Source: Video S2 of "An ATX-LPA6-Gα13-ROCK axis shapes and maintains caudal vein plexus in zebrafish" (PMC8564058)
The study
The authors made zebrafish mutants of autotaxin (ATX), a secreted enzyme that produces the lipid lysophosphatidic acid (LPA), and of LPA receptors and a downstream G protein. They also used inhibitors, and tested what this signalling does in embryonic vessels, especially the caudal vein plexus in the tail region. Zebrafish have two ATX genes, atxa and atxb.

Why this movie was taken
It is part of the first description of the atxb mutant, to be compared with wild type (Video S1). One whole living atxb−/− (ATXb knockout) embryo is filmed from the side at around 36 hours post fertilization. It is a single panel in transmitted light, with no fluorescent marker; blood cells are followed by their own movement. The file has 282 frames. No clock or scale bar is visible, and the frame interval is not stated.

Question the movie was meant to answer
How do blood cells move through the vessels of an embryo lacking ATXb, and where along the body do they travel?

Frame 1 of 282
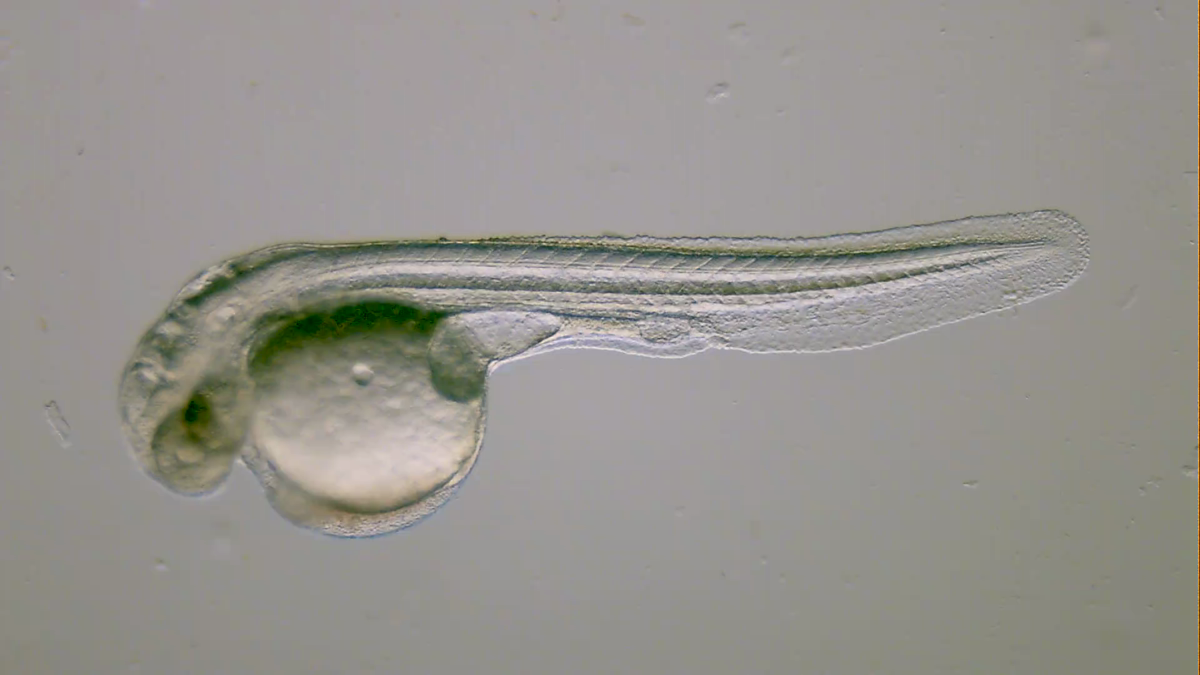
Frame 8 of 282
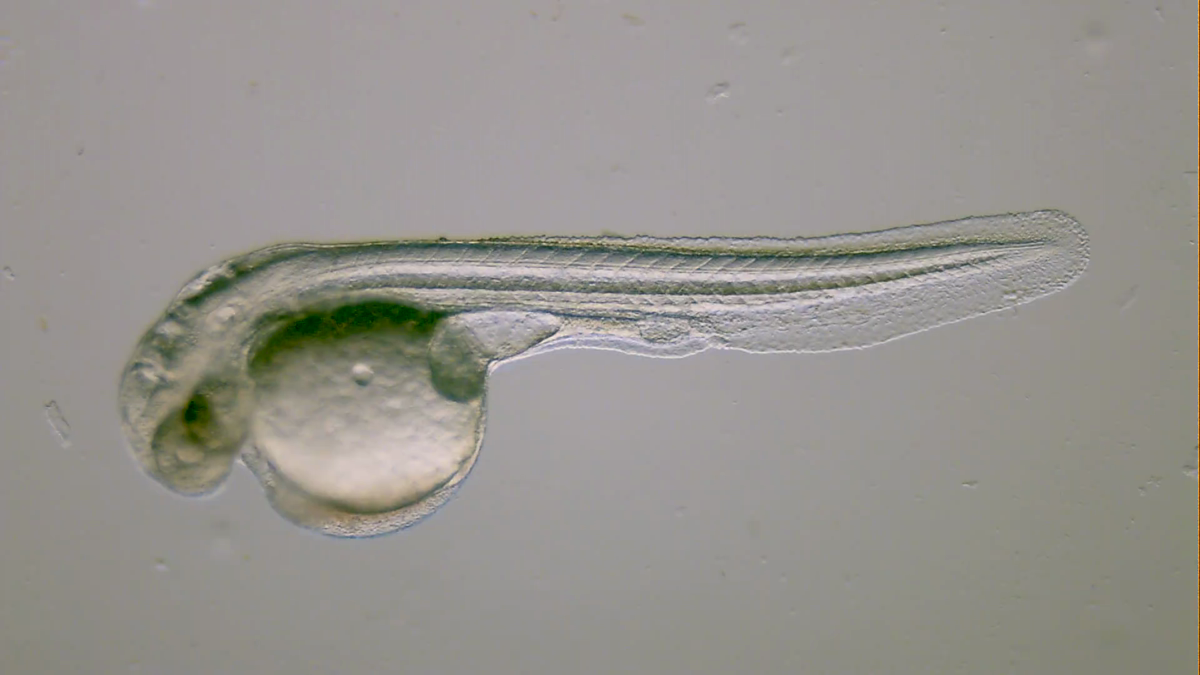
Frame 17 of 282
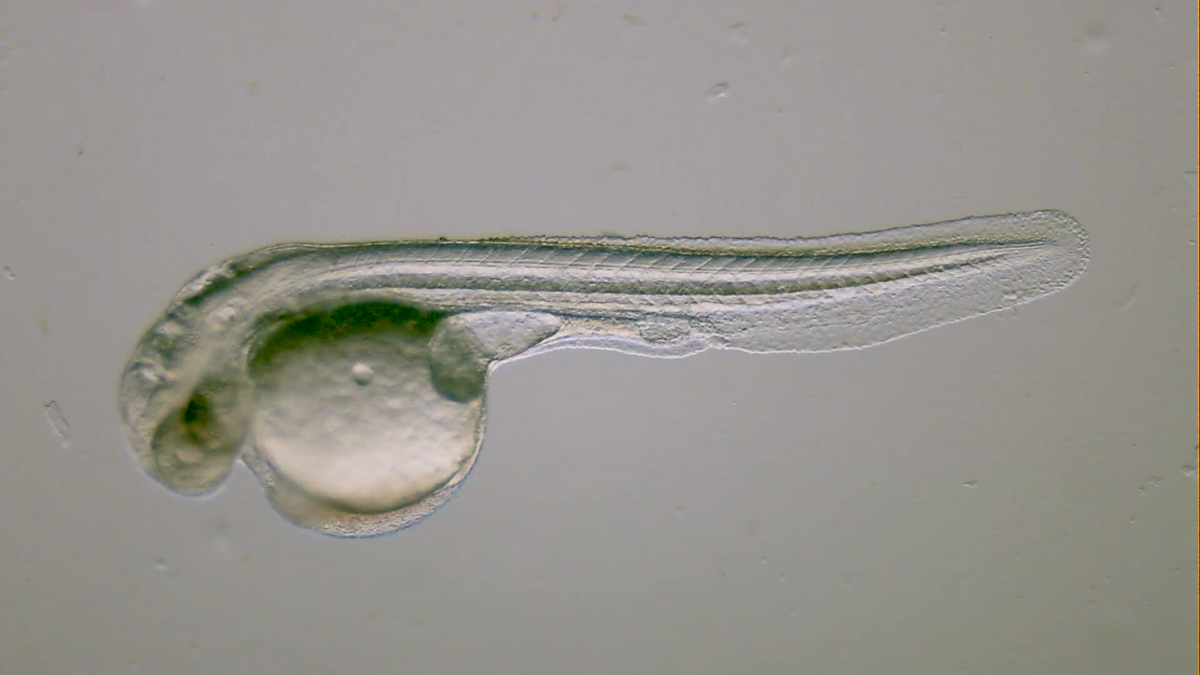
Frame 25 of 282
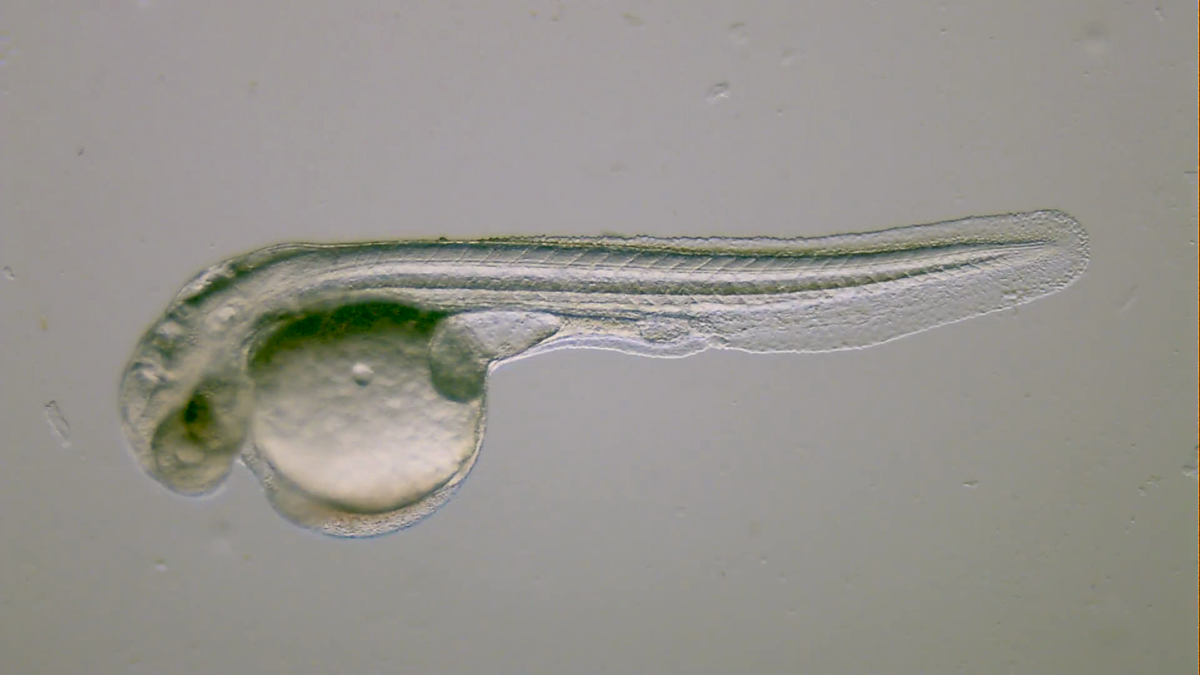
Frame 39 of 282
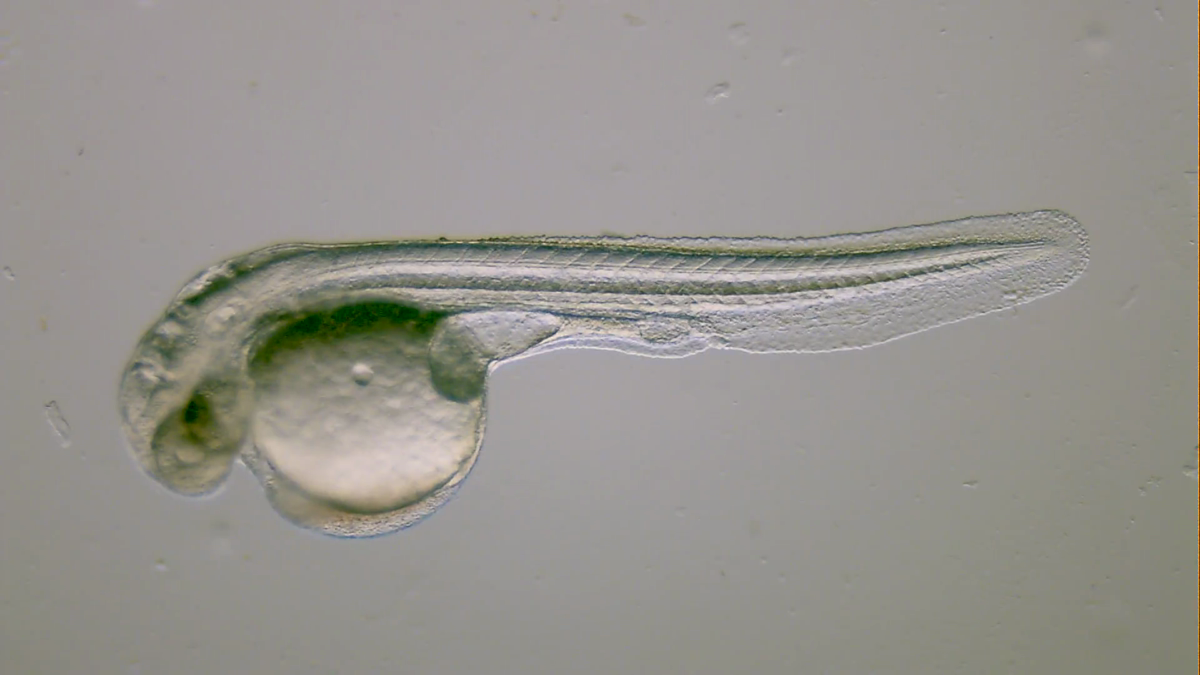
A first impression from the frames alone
Tail venous return runs as one broad, slow, undivided stream. Frames and notes: red cells move headward as a sheet at about 1–1.5% of body length per beat, against 4–6% in the aorta, with no fixed islands seen to split the flow. The presumed wild-type companion shows a mesh around several islands. Known: zebrafish plexus division depends on pillars promoted by flow. Inference: the plexus failed to divide, or its branches fused, through lost LPA signalling or through weak flow. The sheet-like drift is itself informative: a low-shear reservoir could keep itself undivided, because wide means slow and slow means few pillars. Fine strands are not resolvable here.

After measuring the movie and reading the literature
Undivided, slow tail vein: already the paper's result
In one presumed mutant fish embryo, blood in the tail vein runs back as one slow stream with no detectable splits, which the source paper already reports and explains; in side view that stream is narrower, not broader, than the normal mesh.

A zebrafish embryo at a day and a half normally returns tail blood through the caudal vein plexus, a mesh of small veins around islands of tissue. The first reader saw one broad, slow, undivided stream in the presumed atxb mutant. The cause cannot be tested in this movie: there is one embryo, no vessel label, no confirmed genotype and no frame rate.

What is seen mostly holds. Inside the vein band no still island appears at any of five thresholds over the whole movie. In shorter windows 4 of 25 tests show a single spot of 4-6 pixels, so one tiny island remains possible. The presumed wild type shows islands at five of five thresholds, even when shrunk to the thickness of the mutant stream. Headward motion appears in 35 of 35 vein windows, at about 0.8-1.1% of body length per heartbeat; a control line shows none (heart period). The wild-type vein moves at 2.2-3.3%. Aortic speed in the mutant, about 4-7%, is less certain, because one method failed there.

One word is wrong: broad. In side view the stream is 12-17 pixels deep, about half the wild-type plexus at 24-36. The aortic stream is thinner too, so low flow volume and a large hidden cross-section are both possible reasons for the slow vein.

The finding is the paper's own. It states that mutant venous flow is very slow and does not reach the tail, and shows with labelled endothelium a fused sac with fewer columns and separate vessels, also in a second allele. Blocking autotaxin shrinks columns already formed. Reporter movies agree: sac in 2 of 2 presumed mutant files, mesh in 2 of 2 wild-type files.

The suggested loop, in which slow flow keeps the vein undivided, is untested here. Its flow half is known: slowing the heart stops pillar formation. In the source paper restoring flow permits division, but not when autotaxin is blocked. Low flow alone can keep the vein undivided, but restored flow alone is not enough without autotaxin.

A caution concerns the filmed animal: its yolk extension is malformed and red cells gather beneath the yolk. Poor health or delay may add to the weak tail circulation. The passages I read do not mention it. This does not touch the confocal data, but makes the movie a poor single example.

Verdict: real in one embryo, mostly as described, already reported and explained by its authors.

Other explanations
1. Weak flow or delay in an unwell embryo as the main cause here (about 15%; contributor more likely). For: malformed yolk extension, rounded yolk, red cells gathered beneath it; thinner aortic stream; heart period 25% longer if frame rates match, which is unknown. BDM alone blocks subdivision (Fig 7; Karthik). Against: aortic speed per beat, though approximate, is not lower than wild type; paper's heart rate normal at 25-29 hpf, 5 mutants vs 7 heterozygotes, not measured at 36 hpf (Fig S4).
2. Self-maintaining wide-slow-undivided loop as an important factor (about 5%; can coexist with the best reading). For: slow flow and lack of division occur together. Against: in Fig 7 restored flow with ATX blocked does not divide the plexus (3 embryos per group), and inhibitor fuses a divided plexus within 10-20 min, which the authors argue is not due to lost flow. The movie shows no change over time, so it cannot test a loop.
3. Resolution or compression hiding islands of ordinary size (about 3%): wild type shrunk to 0.4 still shows islands in 5 of 5 tests. Pillars under about 4 px cannot be excluded.
4. Movie mismatch (about 3%): phenotype fits the paper's words for Video S2; no label.

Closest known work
PMC8564058 (source, opened): same movie and phenotype with mechanism; left as new are only my speed and width numbers for one embryo.
PMC6026200 (opened): flow drives pillar formation in this plexus; BDM abolishes pillars, isoprenaline increases velocity and pillars. Same flow-to-pillar link; wild type with drugs, no ATX.
PMC8175082 (opened): dilated, slow caudal vein in ccm2 mosaics; differs, pillars are present and obstruct flow.
PMC7518251 (opened): bcar1 mutant, narrow plexus and thick venous tube with flow pattern unaffected; resembles the narrow stream, different gene.
PMC10706262 and PMC8318303: abstracts only, not opened.

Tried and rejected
Space-time correlation and first coherence scan locked to zero or minimum speed in aorta and cardinal vein. A second scan gave NaN in the main vein and minimum speed in 7 of 8 main aortic windows. Replaced by temporal high-pass and sparse-streak tests, which failed in the wild-type vein and in parts of its aorta; a check is used there. In a check single wild-type windows gave outliers (vein 6.5, aorta 0.25 px/frame). First heart-period estimate failed, resolved in a check. First island count counted aorta-vein gaps as holes; redone with a plexus mask and shrunken wild type. Somite autocorrelation was ambiguous, read by eye. A sixth movie was refused.

